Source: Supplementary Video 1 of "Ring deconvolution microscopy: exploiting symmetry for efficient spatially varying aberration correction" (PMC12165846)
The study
The authors develop computational deblurring for microscopes whose blur changes with distance from the centre of the field of view, and compare it with other methods on several kinds of microscope.

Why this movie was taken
It is a test on a live, moving sample. Adult tardigrades (Hypsibius exemplaris, 3-6 weeks old, some starved and some not) were stained overnight with a fluorescent nucleic acid stain (excitation 502 nm, emission 530 nm), isolated on a glass slide and filmed with a UCLA Miniscope v3, a miniature microscope. Grey level is fluorescence. Each frame was deblurred separately. All five panels show the same recording: top row, Measurement (before deblurring), Deconvolution (one blur shape for the whole field), U-Net (a baseline neural network); bottom row, Ring deconvolution (blur varying with radius) and DeepRD (a neural network given the measured lens aberrations). Frame interval and scale are not given; 150 frames. The paper does not identify the other bright material in view.

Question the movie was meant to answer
How do fine detail, contrast and background in a moving animal compare between the five panels, at the centre and towards the edges of the field?

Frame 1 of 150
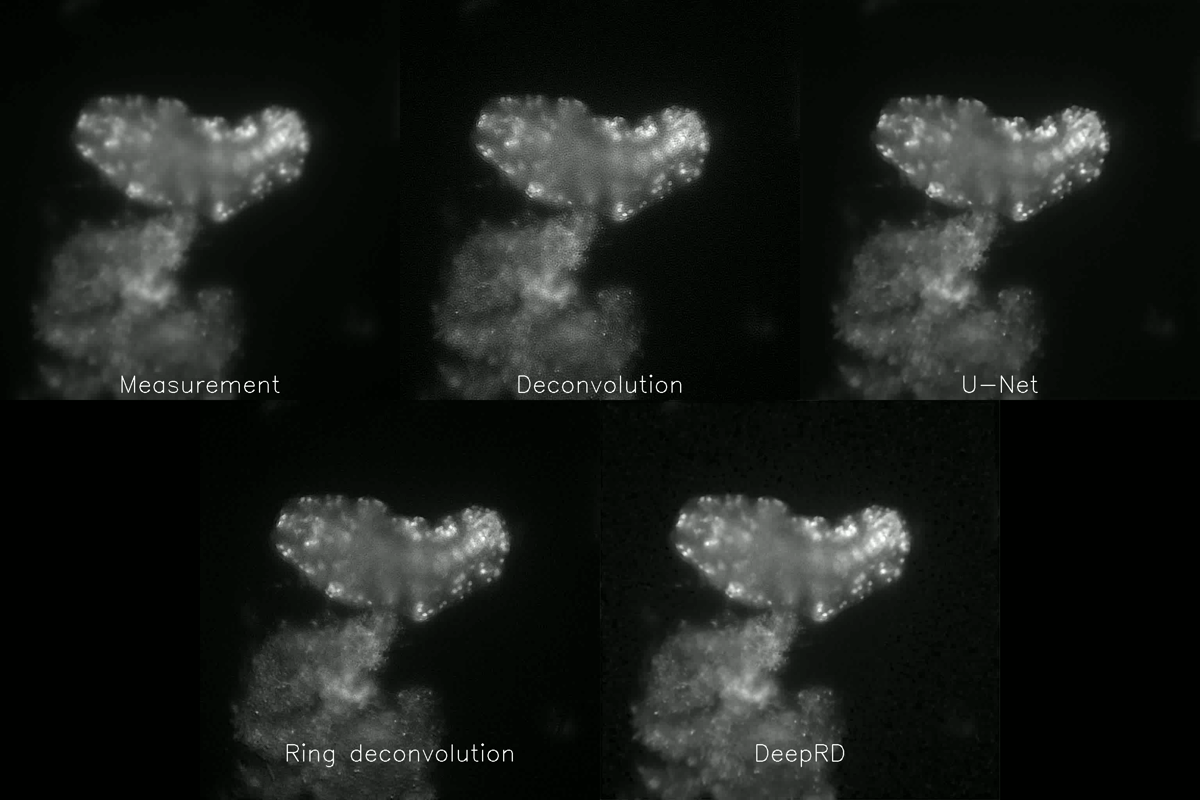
The brighter body is a tardigrade, *Hypsibius exemplaris*, an animal of about 1,400 cells as an adult, some 280 of them storage cells (PMC10924213). A single-layered epidermis under a flexible cuticle encloses a fluid-filled cavity with gut, gonad and free-floating storage cells. From other work, muscles anchored to the cuticle work against this pressurised fluid to bend the trunk and swing four pairs of clawed legs. The nucleic acid stain should mark nuclei most strongly and RNA-rich cytoplasm more weakly. Movement will carry those stained cells across the field and through focus, testing whether each deblurring method keeps them distinct.

Here the animal is hydrated and bent rather than shrunken into a tun, with one flank indented and the opposite side drawn to a blunt point, probably a leg or a body fold. Bright puncta crowd its margin and one end, probably epidermal nuclei seen edge-on and perhaps storage cells, while the hazier middle probably combines gut and out-of-focus tissue. Head and tail cannot be assigned yet. The dimmer, granular mass touching it is unidentified; food or debris is possible. Marginal puncta separate better in the processed panels than in Measurement, though Deconvolution adds grain and DeepRD a mottled background. One frame cannot show movement.

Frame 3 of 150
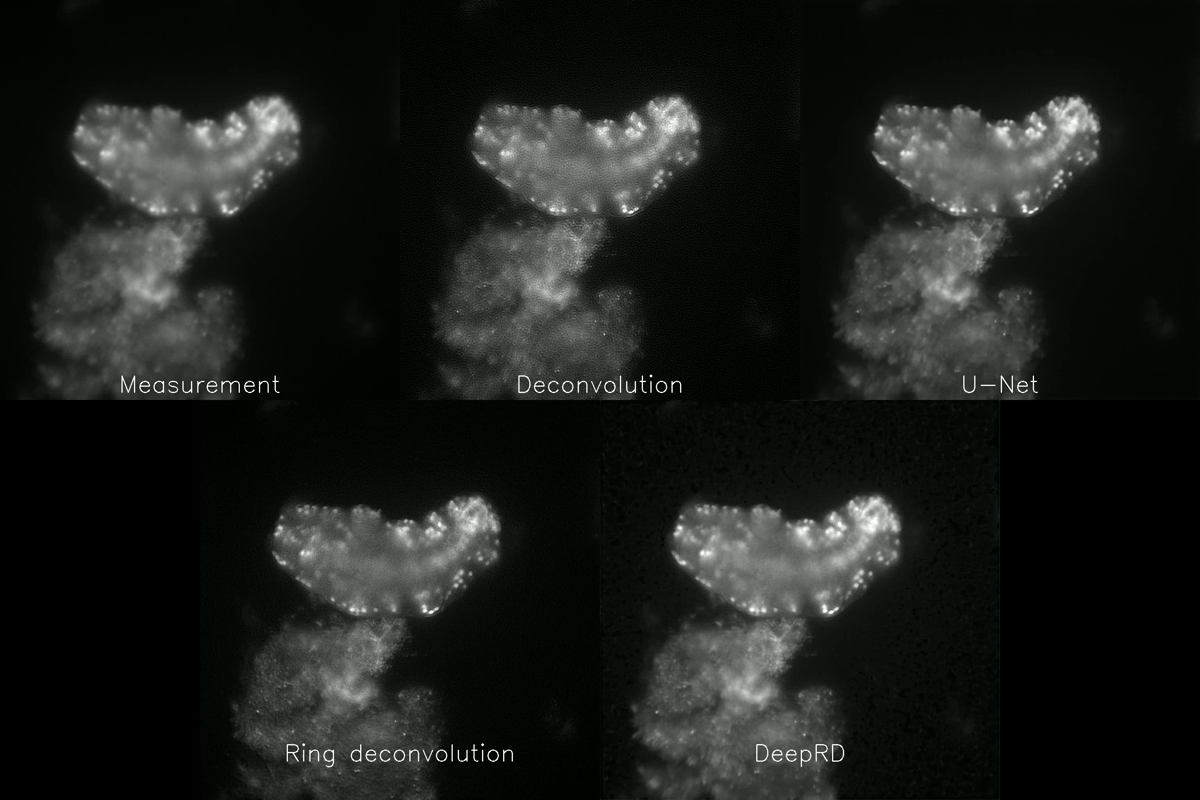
The tardigrade is actively bending, its trunk curling into a smoother crescent as one end lifts toward the indented flank. The unidentified mass beside it stays put, so this is the animal's own movement rather than stage drift. From other work, tardigrades have longitudinal trunk muscles and leg muscles but no circular body-wall muscle. Fibres on the concave side are therefore probably shortening while pressurised body fluid keeps the opposite flank taut.

Over these frames the blunt point flattens into a shallow corner, still carrying bright puncta, as the neighbouring flank fills out. That makes a body fold more likely than an extended leg, though a retracting leg or slight roll could look similar. A hazy band now follows the curve into the raised end, probably gut or another elongated internal tissue bending with the trunk. Nuclei along the convex flank show as a clearer row, especially in U-Net, Ring deconvolution and DeepRD. Since the row also sharpens in Measurement, tissue moving into focus probably contributes.

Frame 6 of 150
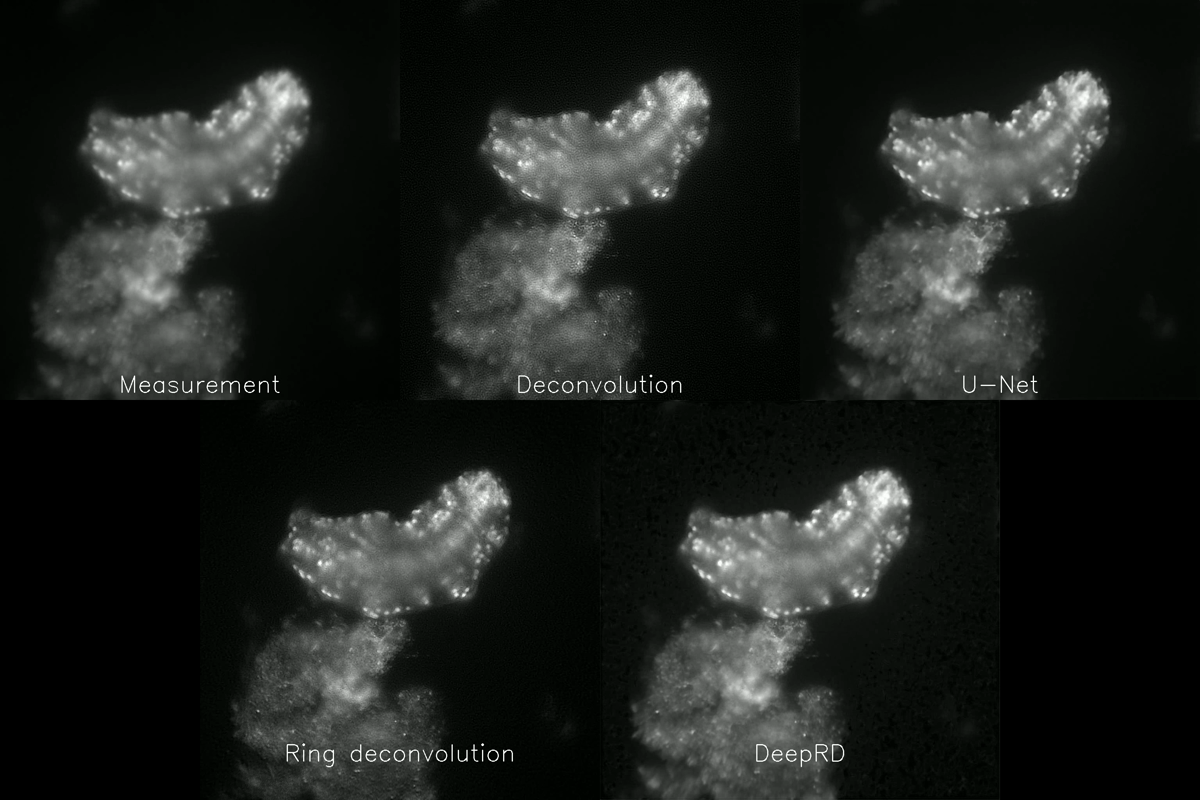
The tardigrade is now extending its raised end outward instead of curling it tighter, and its whole trunk pivots slightly while the neighbouring mass stays still. The short, crumpled lobe lengthens, and stained cells bunched in the indented flank spread into a row along it. This fits longitudinal muscles on the concave side partly relaxing while body-fluid pressure re-extends the tissue, although an end tilting into the focal plane would also look longer. The hazy internal band lengthens with it, as expected if the gut is carried passively.

On the convex flank, the corner smooths briefly, then sharpens again with bright nuclei still at its tip. That weakens my preference for a passing fold: a leg base or a recurring body-wall crease is equally plausible. A small blurred knob also emerges at the opposite end, perhaps a limb. Ring deconvolution and DeepRD keep the spreading nuclei more distinct than Measurement, where they partly merge.

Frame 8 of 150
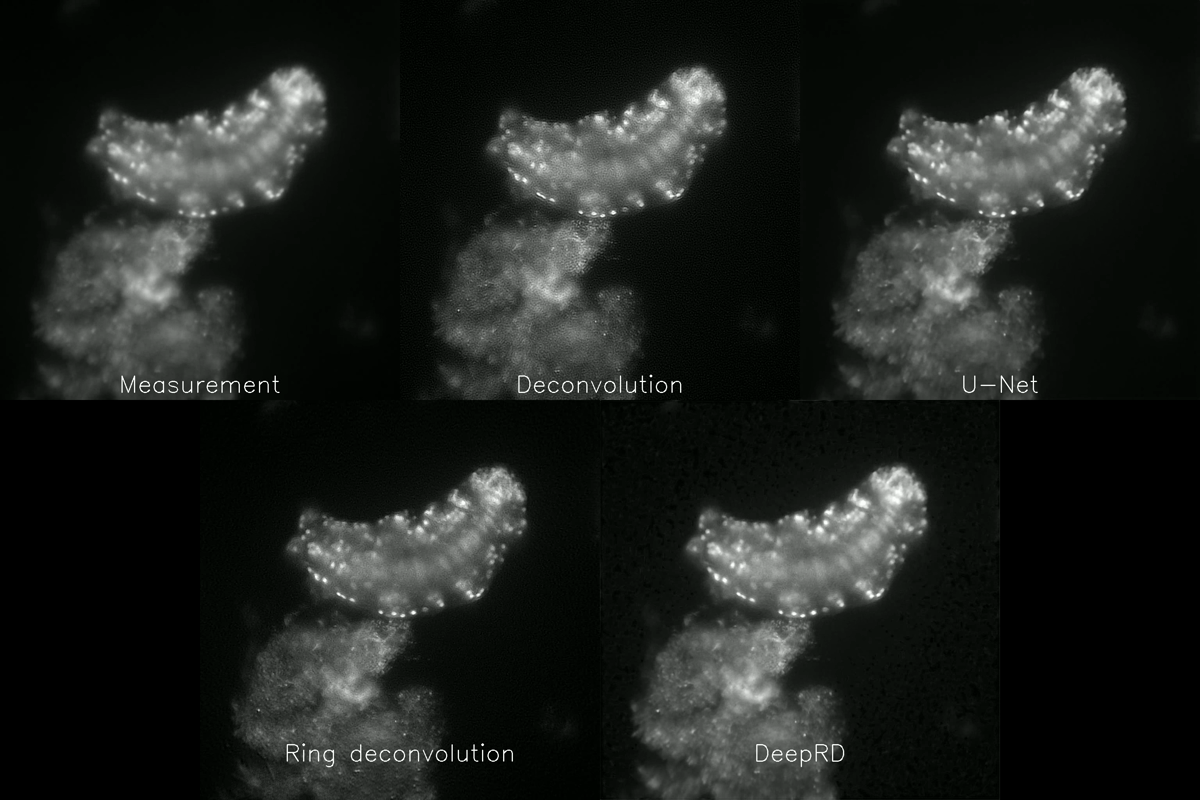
The tardigrade keeps straightening and now also shifts bodily toward its raised end, while the neighbouring mass stays in place. The raised lobe reaches outward, the notch in the concave flank opens, and the convex corner and its nuclei move in the same direction. Muscles on the concave side are probably still relaxing as fluid pressure restores length, with shortening on the convex side perhaps helping. The frames do not show whether claws are gripping anything.

At the trailing end, two small blurred knobs now stand apart. They could be the hind legs, which in tardigrades point backward from the rear, making the raised end tentatively the head; no mouth or pharynx confirms this. A faint bulge beyond the nuclear row near that end may be another limb, or body wall exposed by a slight roll.

The internal band gains faint crosswise texture, perhaps folded gut or overlying cells entering focus. It is easier to see in Ring deconvolution and DeepRD than in Measurement.

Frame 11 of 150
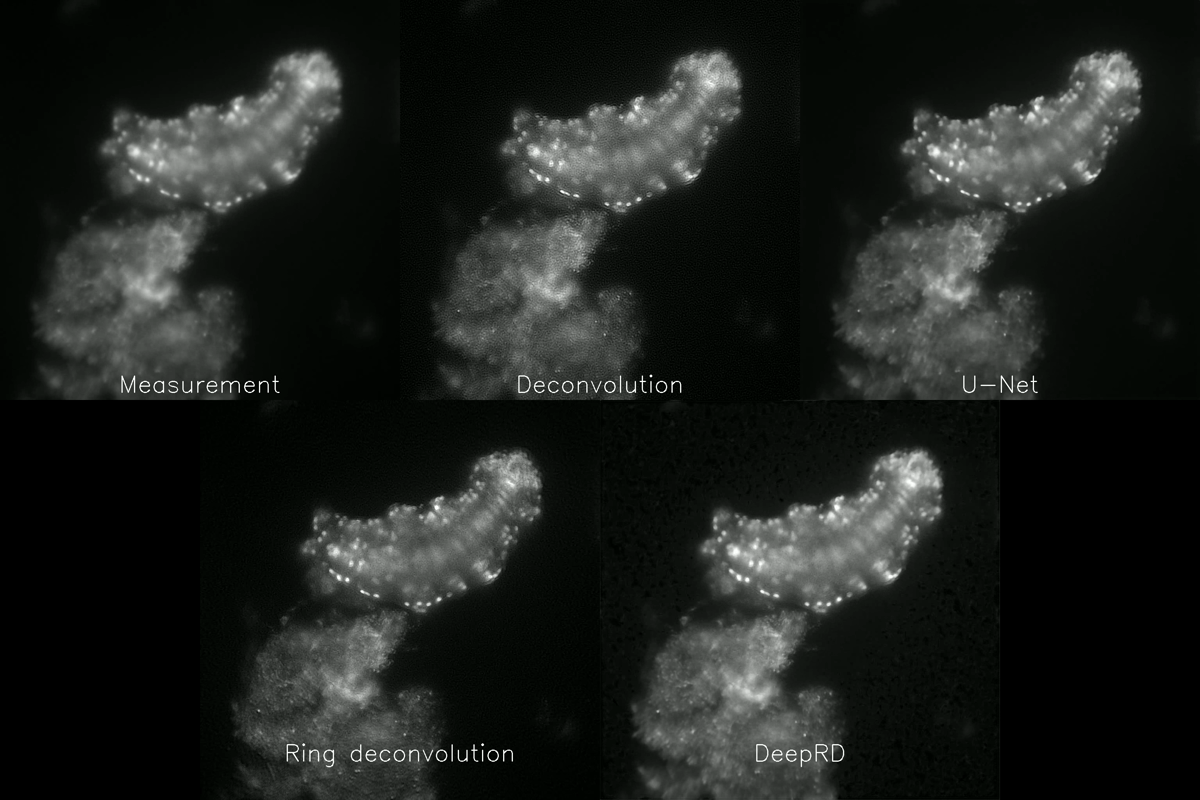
The tardigrade is now moving mainly as a whole, advancing steadily toward its raised end and pivoting slightly, while the mass beside it stays fixed. Both ends shift forward with little gain in length, so further straightening no longer explains most of the motion. Leg muscles pulling on gripped claws could drive it, but neither claws nor a stepping cycle are visible, and a push against the mass remains possible.

The convex flank develops a second, shallow corner at mid-trunk, lined by nuclei like the first, and the blurred lobe beyond the nuclear row near the rear becomes clearer. Together these could be successive leg bases, with the rear limb out of focus, although folding body wall could look similar. Along the concave flank, bright clumps give way to small rounded bumps, probably as the flank rolls through focus.

The crosswise texture persists as the trunk moves, so it probably belongs to the animal's tissue; Ring deconvolution and DeepRD separate it best.

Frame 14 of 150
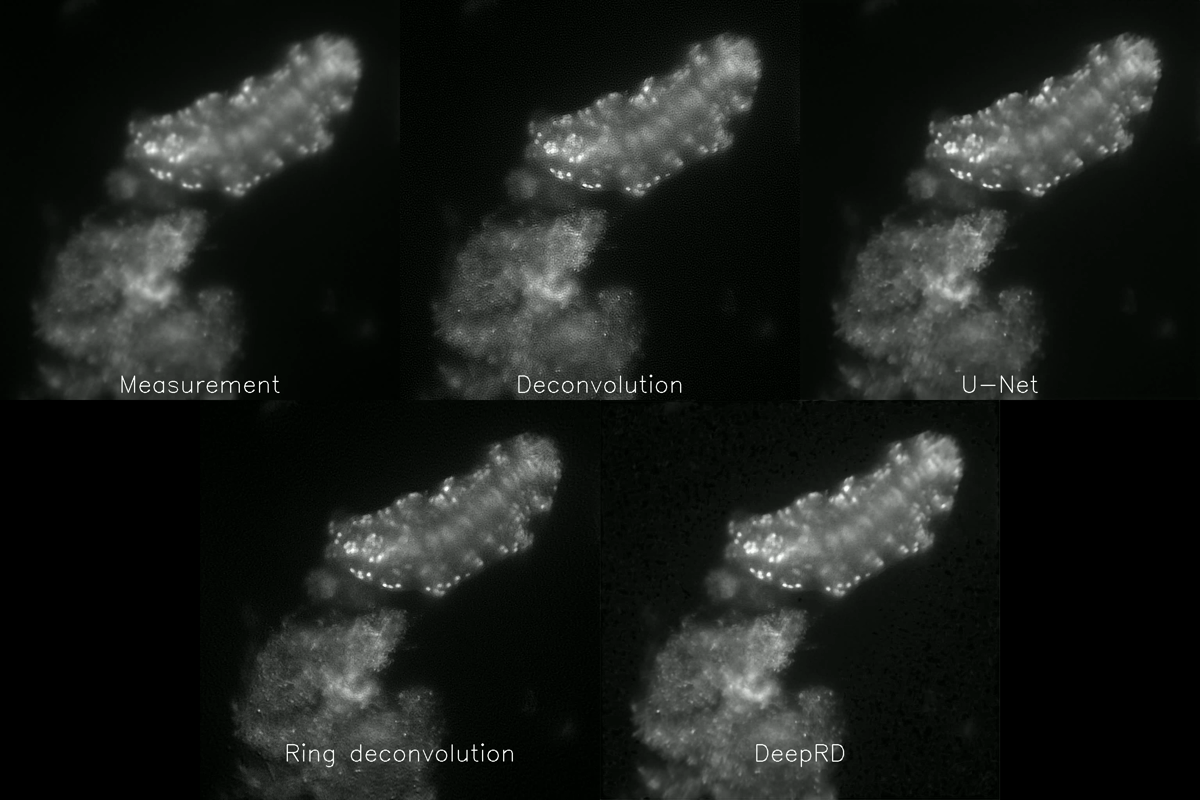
The tardigrade is straightening again while it advances, and it pulls clear of the neighbouring mass. The concave flank opens almost flat, so muscles there are probably still relaxing while the pressurised body cavity restores the trunk's shape.

The two knobs at the rear shrink and blur into the margin, as hind legs would if drawn in or turned out of focus. The blurred lobe beside them hardly moves as the trunk slides past it, and ends up as a rounded, out-of-focus knob behind the body. With two knobs already accounting for the hind pair, this third one is more likely loose material than a hind leg left gripping the slide, although a more forward leg hidden beneath the trunk is not excluded. Only faint haze links it to the trunk.

The trunk probably also rolls slightly: the continuous nuclear row on the convex flank breaks into shorter groups, while a cluster of rounded, stained bodies sharpens near the rear. These could be epidermal nuclei seen face-on, storage cells or part of the ovary. Deconvolution, Ring deconvolution and DeepRD separate them better than Measurement, but Deconvolution adds grain.

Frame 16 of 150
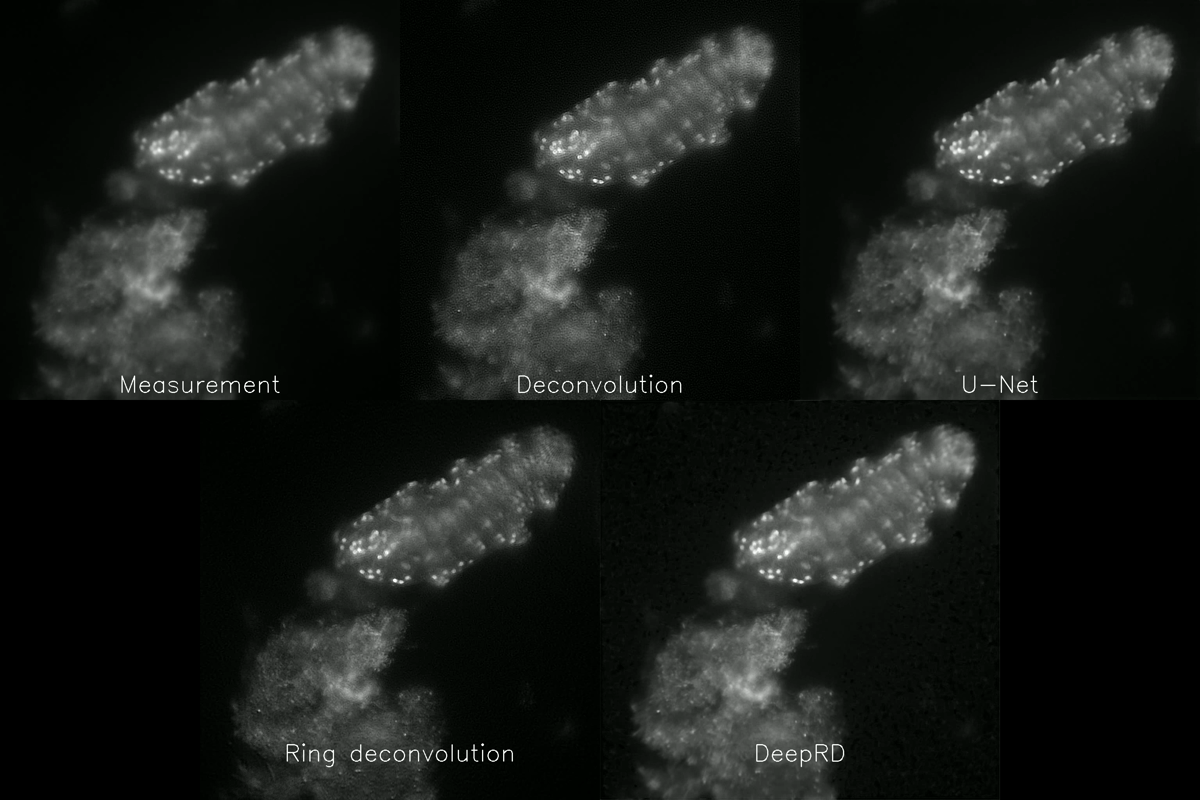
The tardigrade is lengthening from the front, probably over planted legs. Its leading end moves out by about a twentieth of its body length and its rear by about half that, while two nuclei-bearing corners on the formerly convex flank keep their places on the slide and the notch ahead of them deepens. A fold in the body wall should travel with the trunk, so these corners are more likely leg bases in stance, the phase when a leg holds its place while the body moves over it. Leg muscles pulling against those contacts could drive the advance, with pressurised fluid extending the trunk as longitudinal muscles relax. No claws are visible.

The blurred knob by the rear stays put and keeps its round shape as the trunk draws away, with no stretching or release, as expected of loose material.

The crosswise texture is now a series of fairly regular transverse bands, with stained bodies in short rows at the rear. Rows of epidermal cells seen face-on would explain this better than a folded gut, although transverse folds could too. Ring deconvolution and DeepRD show these bands more clearly than Measurement.

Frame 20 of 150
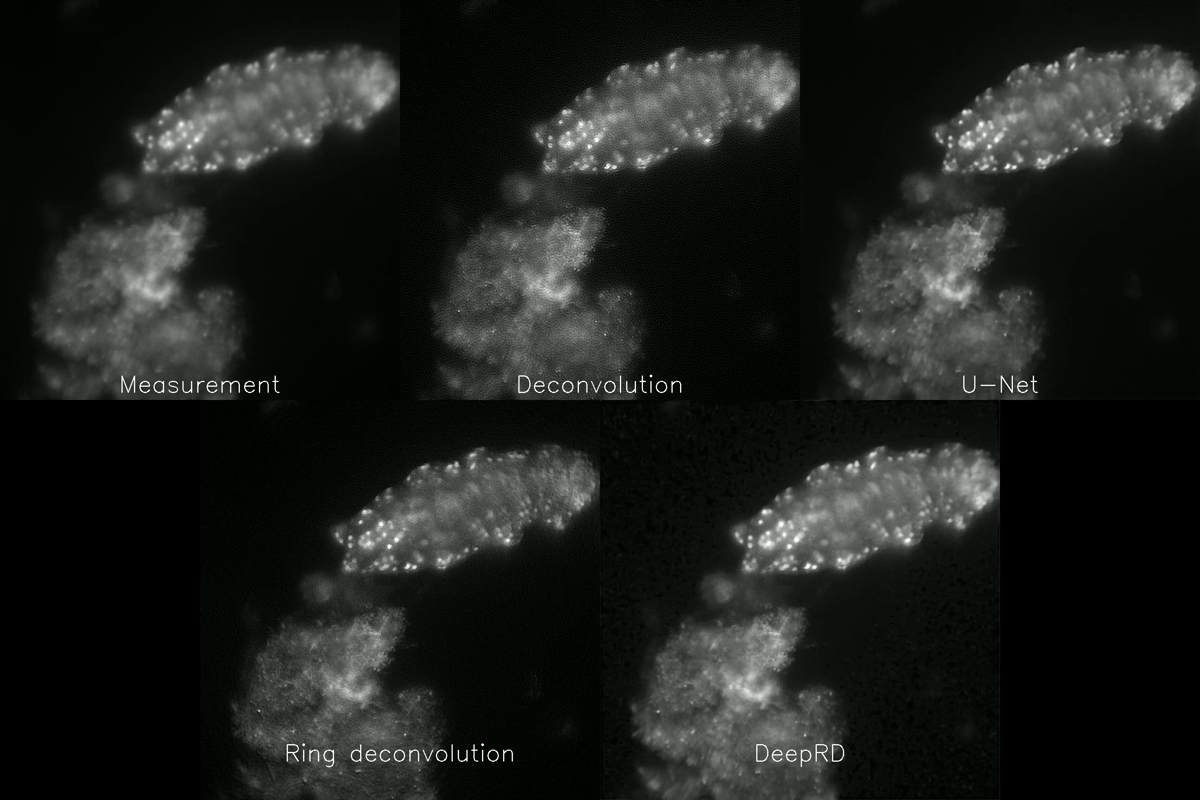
The tardigrade has reversed its bend: the leading end swings toward the formerly convex flank, while the opposite flank bows outward. Simple relaxation and fluid pressure would straighten the trunk but not curve it past straight, so longitudinal muscles on the newly concave side are probably now shortening. The swing is steady, and the leading end reaches the edge of the field, so further lengthening cannot be judged.

Along the newly concave flank, the two corners nearer the rear still hold their places on the slide while the front of the trunk moves on, and the foremost corner shifts forward early and then settles. That pattern fits legs in stance with one taking a step.

The rear margin changes from rounded to squared, with a stained point at each corner. The paired hind legs coming back out or into focus would do this, although body wall creasing as the trunk turns could too. The blurred knob still hardly moves, as loose material would.

The transverse bands turn with the trunk, so they belong to the animal. At the field edge, U-Net, Ring deconvolution and DeepRD bring out spots or streaks in a leading end that stays hazy in Measurement, though finer texture there is not necessarily truer.

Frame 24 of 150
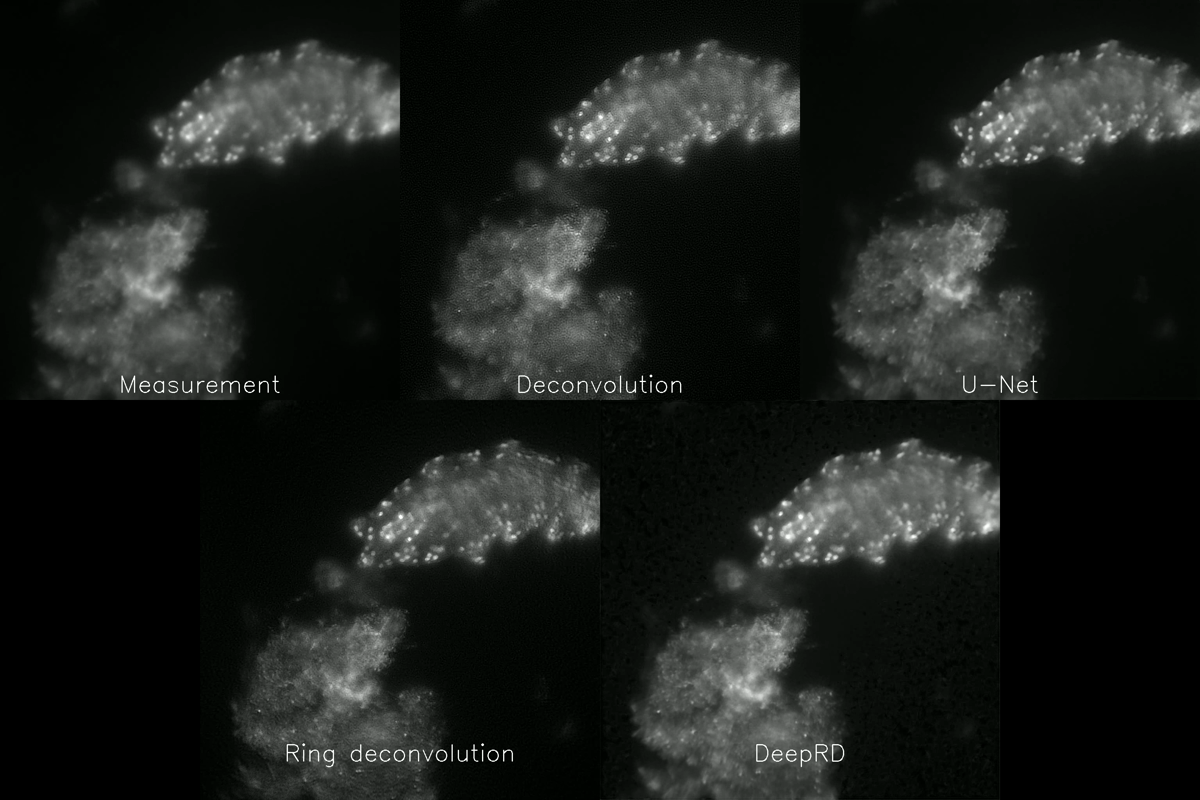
A leg on the concave flank probably takes a step. The nuclei-tipped corner at mid-trunk, which had held its place on the slide, swings forward by about a seventh of the body length in three frames and then begins to slip back, while the lobe ahead of it stays where it is. A buckle in compressed wall should not travel past its neighbour like this, whereas other work describes tardigrade legs as unjointed and swinging simply back and forth (PMC6837179). A corner sharpens on the opposite flank too, roughly across from it.

The trunk also curls further in its new direction, its back half arching as the leading end leaves the field, so muscles along the concave flank are probably still shortening. The rear follows forward.

The blurred knob, still at first, then shifts in step with the advancing rear, and faint haze still bridges the gap. Both hind-leg points remain on the trunk, so the knob is probably sticky debris in tow. A faint beaded strand also appears between knob and mass, perhaps material being pulled loose.

At the field edge, Ring deconvolution adds fine streaks absent from Measurement, which should not be read as tissue.

